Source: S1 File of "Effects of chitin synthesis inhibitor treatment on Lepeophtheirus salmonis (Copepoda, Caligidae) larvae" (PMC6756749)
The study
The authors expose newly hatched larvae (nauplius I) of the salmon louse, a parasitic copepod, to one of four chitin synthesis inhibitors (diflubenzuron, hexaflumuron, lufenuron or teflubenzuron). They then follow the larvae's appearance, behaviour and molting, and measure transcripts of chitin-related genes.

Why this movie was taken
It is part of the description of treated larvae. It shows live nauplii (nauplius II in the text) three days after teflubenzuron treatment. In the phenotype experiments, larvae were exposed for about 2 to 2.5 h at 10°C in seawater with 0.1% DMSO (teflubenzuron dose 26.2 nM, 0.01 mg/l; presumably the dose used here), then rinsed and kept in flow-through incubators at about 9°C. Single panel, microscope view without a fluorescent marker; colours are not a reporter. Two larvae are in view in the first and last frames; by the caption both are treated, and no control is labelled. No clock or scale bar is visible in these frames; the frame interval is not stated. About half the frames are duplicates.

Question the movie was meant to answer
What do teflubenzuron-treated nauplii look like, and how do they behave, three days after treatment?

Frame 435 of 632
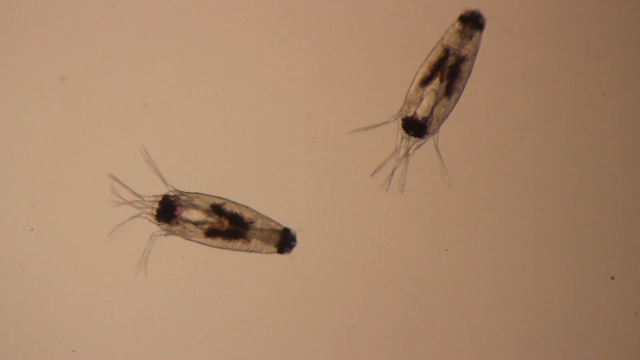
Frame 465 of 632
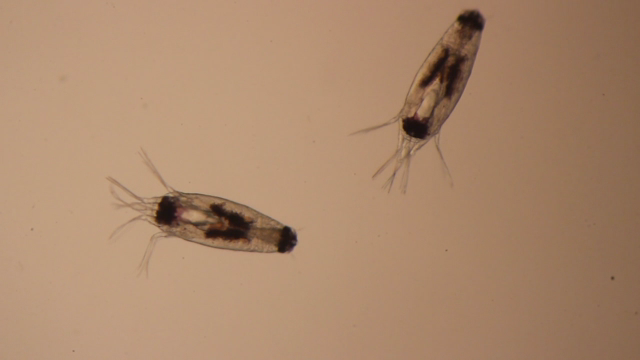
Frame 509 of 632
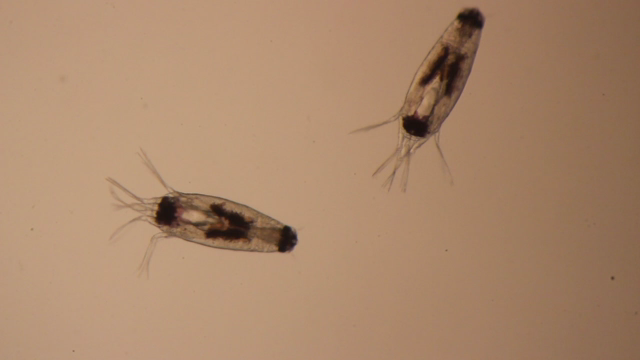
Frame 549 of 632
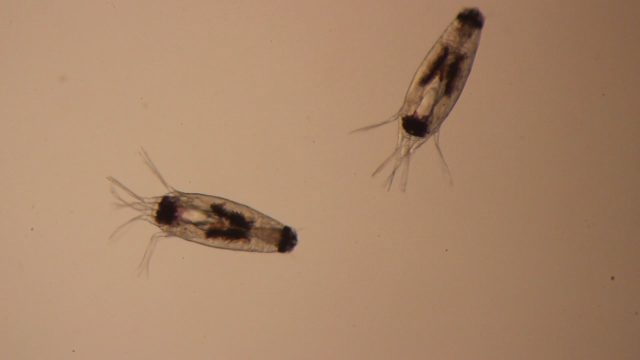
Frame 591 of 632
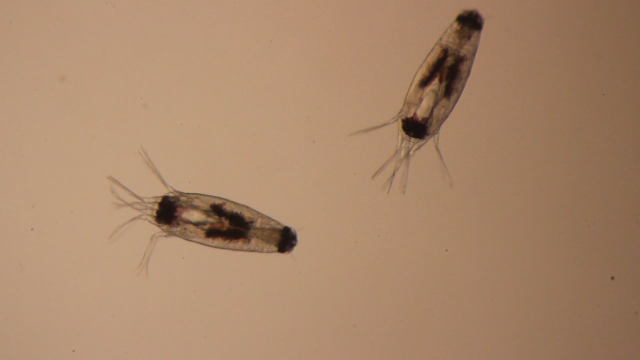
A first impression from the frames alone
Two successive strong flicks give nearly equal and opposite displacement. By the notes, the flick at 503 moves the animal tailward by a little over 1% of body length and the one at 553 moves it forward by about the same amount. Limbs blur on both sides each time. Where viscosity dominates, a limb that goes out and back along the same path gives almost no net thrust; swimming needs the limbs and setae to differ between power and recovery strokes. Inference: these flicks may be almost reciprocal strokes whose small residual varies in sign. Setae that no longer spread and fold, soft limb joints, disturbed order among limb pairs or substrate contact could each cause this. It sharpens the question from weak force to lost stroke asymmetry.

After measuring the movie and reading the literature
Louse larva's flicks push both ways, then creep
A drug-treated salmon louse larva makes quick limb flicks that jerk it about 1% of a body length forward or, less often, backward, usually followed by a slow forward creep; without a control or faster video this cannot show whether its swimming stroke has lost its asymmetry.

Two tests that the idea needs cannot be run: comparison with untreated larvae, because this is the paper's only movie, and tracing of the limbs through a stroke, because each flick lasts one or two kept frames. Loss of stroke asymmetry is therefore untested here.

The salmon louse nauplius swims by rowing three pairs of head-end limbs. In this clip, three days after teflubenzuron, the upper-right larva lies still and flicks now and then. The first reader noted two neighbouring flicks with opposite displacement. They are real. Trunk registration that recovers known shifts to 0.02 px gives a tailward step of 1.7 px at 503, settling at 1.34 px, and a forward step of 1.88 px at 553: 1.0 and 1.3% of a body of about 140 px. Eye and tail patches move together while dust and the other larva do not. Limb blur accompanies both.

All ten clear flicks give a mixed picture. Settled displacement is forward in 8 and tailward in 2, but this bias could be chance (p 0.15) and lies mostly in the first five. The fast part alone is forward in 6, near zero in 2 and tailward in 2 (p 0.54), which agrees with the first reader's remark that a small residual varies in sign. Against a purely reciprocal cycle, a slow forward creep follows in 9 of 10 flicks (p 0.002, chosen after seeing the data), absent from 15 quiet windows, and turning is one way in 7, the other way in 1. The creep runs forward after tailward 503 as well as after forward steps, so it is not simply elastic recoil. Its cause is not shown.

The limbs regain their pose after a flick, but any complete stroke does that. The plainest account, inferred, is weak and variable flicks by a larva resting on or held by a surface, since it hardly moves between most flicks; different limbs blur in different flicks. Backward slip and turning by unequal strokes are also part of normal beats in free-living copepod nauplii. Drug weakness may contribute.

The source paper reports little or no activity from two days on, with normal antennae. Fig 2 shows form, Fig 3 molting and Fig 5 transcripts; none measures flicks. What remains new is a small measurement in one treated larva. High-speed video of treated and untreated larvae, resting and free, would decide.

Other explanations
1) Lost stroke asymmetry (first reader). For: fast steps vary in sign (6/2/2, p 0.54), net fast motion over the last five flicks is near zero, and limbs regain their pose. Against: a forward creep in 9 of 10 flicks and turning mostly one way mean the whole cycle is not purely reciprocal; neither tests treated against untreated. Regained pose is uninformative, since every complete stroke ends where it began. About 0.15.
2) Weakened limbs or general morbidity with asymmetry intact: fits 'little or no activity' and 1% steps; no control. About 0.2.
3) Different motor acts (power-biased, recovery-biased, one-sided): allowed by the differing blur, not resolved. About 0.13.
4) Stage, camera or registration artefact: excluded by specks, second larva and synthetic shifts. About 0.01.
Rivals 1 to 3 can coexist with surface contact.

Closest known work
Nearest, PMC3480368 (passages opened): high-speed video of nauplii of three free-living copepods. Same: body moves backward in recovery strokes (Acartia 10-40% of the power-stroke distance); some turn by unequal strokes; setae spread in power and fold in recovery. Differs: free-swimming, millisecond beats, other species, no drug. Left as new: only the step sizes and slow creep of one treated louse larva.
PMC6756749 (source, opened): same animals; reduced activity, no kinematics. PMC7828418 (passages opened): chitin synthase knockdown leaves female lice unable to swim or attach, flexible cuticle; later stage. PMC10348970 (passages opened): nauplii stop moving in low salinity. Search abstract only: PMC10579435 (LsPxtl-1 knockdown, poor swimming of nauplii), PMC8268059 (nauplius swimming model).

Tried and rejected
My first reading, that a forward bias in 8 of 10 flicks counts against lost asymmetry, was narrowed: it is not significant (p 0.15), is mostly in the first five flicks, and vanishes in the fast part (p 0.54). First speck tracker lost its target and the centroid method returned nothing; patch tracking worked on three specks, a faint fourth failed. First trunk mask fitted poorly in early frames and on the other larva after 533; only the second, validated mask is used. Brightness change at 549-557 (138.2 to 136.0) was fitted out and specks did not move. Flick 37 (during early drift) and weak event 295 were left out of the counts. Seven searches of open titles and abstracts found no study of stroke asymmetry under these drugs.

